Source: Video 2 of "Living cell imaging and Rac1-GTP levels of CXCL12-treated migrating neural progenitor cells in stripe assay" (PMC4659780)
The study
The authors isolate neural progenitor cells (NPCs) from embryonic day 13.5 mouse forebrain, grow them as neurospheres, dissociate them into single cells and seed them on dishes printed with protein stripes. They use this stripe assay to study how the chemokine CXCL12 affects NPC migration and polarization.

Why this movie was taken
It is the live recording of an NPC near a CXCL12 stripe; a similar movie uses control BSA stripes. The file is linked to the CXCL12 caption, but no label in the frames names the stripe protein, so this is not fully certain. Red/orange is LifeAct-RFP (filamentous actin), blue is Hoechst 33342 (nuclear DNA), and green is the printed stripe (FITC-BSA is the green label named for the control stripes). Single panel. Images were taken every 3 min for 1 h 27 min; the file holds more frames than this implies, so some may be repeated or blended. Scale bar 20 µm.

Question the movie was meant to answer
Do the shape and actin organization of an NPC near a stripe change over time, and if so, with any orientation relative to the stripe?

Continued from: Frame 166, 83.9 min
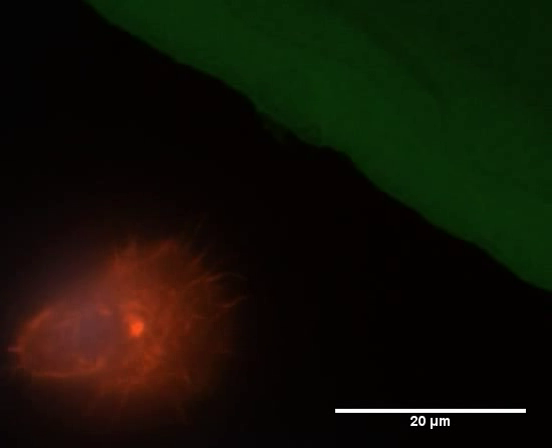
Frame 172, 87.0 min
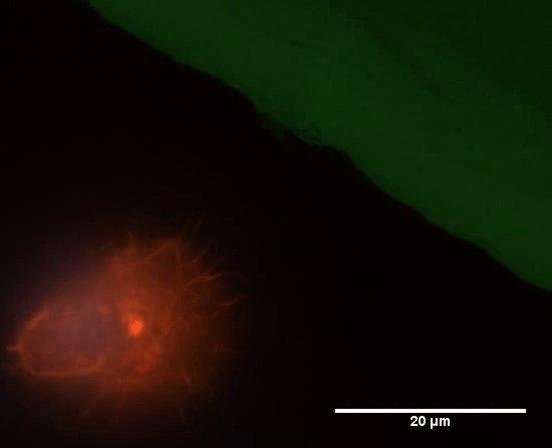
The progenitor is keeping its spiky front and well-defined rear, and it ends the recording still probing. At about 85 min, LifeAct resolves more sharply into separate bundles. Two meet in a peaked corner on the stripe-facing flank, and short spikes stand out on the away-facing lobe. The sheet between bundles may be thinning, but diffuse LifeAct dims across the cell, so focus probably contributes.

The rear rim brightens in patches, and its fine spike persists without shortening. This fits an anchored retraction fibre, though a stable filopodium is not excluded.

The faint hairs beyond the stripe-facing corner are now clearer, with tips still roughly 12 µm from the stripe, confirming that they are real without showing growth. Nucleus and actin spot hold position. Over the whole movie, the cell turned a compact actin cap into a broad filopodial front, and its nucleus moved about 4 µm toward that front before about 45 min while the rear gained only about 1 µm. Some protrusions faced the stripe, but the cell kept its original axis and made no visible contact, so guidance by the stripe protein remains unproven.

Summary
A neural progenitor moves by assembling actin at its front, adhering there, and contracting to bring its nucleus and rear forward. This progenitor did the first step strongly and the nuclear step once. At 0.0 min it was compact, about 15 × 9 µm, with LifeAct enriched opposite the nucleus. The same pole formed a broad, spiky rim by 13.7 min, then alternated between sheet-like edges, lobes and spikes, and the LifeAct-labelled area grew from about 125 to 205 µm² by 50 min. At 35.1 min it held a loop aimed at the stripe, which had collapsed by 40.2 min. From about 58 min, fine LifeAct bundles, probably filopodia, came to dominate the front. At 87.0 min the cell was about 24 µm long including its hairs.

Between about 7 and 45 min the Hoechst peak advanced roughly 4 µm relative to the stripe, in several small steps, and then held. The rear rim gained only about 1 µm, so the nucleus moved forward inside the cell. Late on, a fine spike, first clear by about 75–78 min, marked the rear tip, but the rear did not measurably retract. Dim Hoechst leaves an error of a few tenths of a micrometre per step. Jumps in brightness at 19.8 and 69.2 min are at least partly imaging changes.

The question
The movie answers this partly. Shape and actin organisation clearly change: the compact actin cap at 0.0 min becomes a wide rim at 13.7 min, a lobed front at 35.1 min and a filopodial front at 67.7 and 87.0 min. In the authors' matching BSA control, one cell stays round (length-to-width ratio about 1.1) and does not spread over the same time, but the two cells differed in shape from the start.

Orientation toward the stripe is not established. The loop at 35.1 min and the hairs at 67.7 min favour the stripe-facing half, and the nearest visible tip ends about 12 µm away from about 67 min, against more than 20 µm initially. But hairs also grow away from the stripe at 87.0 min, and both the long axis and the nuclear movement stay about 45° off the direct path. The bias may simply reflect initial polarity. In the authors' longer CXCL12 movie, a cell starting beside the stripe moves onto it, so proximity or contact may matter. One cell on each side, without contact here or a label naming the protein, cannot show guidance.

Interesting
1. *The nucleus closes on a LifeAct spot that stays still.* Clumps ahead of the nucleus at 19.8 min condense into one spot that then moves by only about 0.3 µm, while the nucleus narrows the gap from about 7 to 5 µm by 44 min. The spot brightens strongly between 35 and 57 min; its later growth coincides with the imaging change at 69.2 min. In migrating cortical interneurons the nucleus translocates toward the centrosome (PMC10695954), and lymphocyte centrosomes nucleate F-actin (PMC4802043), so centrosomal actin is one guess. A dorsal ruffle or LifeAct-RFP in endosomes or lysosomes is as possible. Co-imaging centrosome and lysosome markers, with phalloidin at the end, would distinguish these.

2. *Filopodia-like bundles replace smoother edges on both flanks.* Branched actin may be giving way to bundled actin, or a retreating sheet may be exposing bundles and retraction fibres. I am moderately sure of the change, less so of the cause: focus varies here, and in the control the cell's surface spikes give way to a rim as the stripe blurs. TIRF imaging with fascin and Arp2/3 markers, plus CK-666 or formin inhibition, would test it.

3. *The front and nucleus advance more than the rear.* An anchored rear or weak rear contraction could uncouple them; the persistent rear spike suggests anchorage. Confidence is moderate for the uncoupling and low for the cause. Traction-force imaging with paxillin, and local rear detachment or myosin II inhibition, would test this.

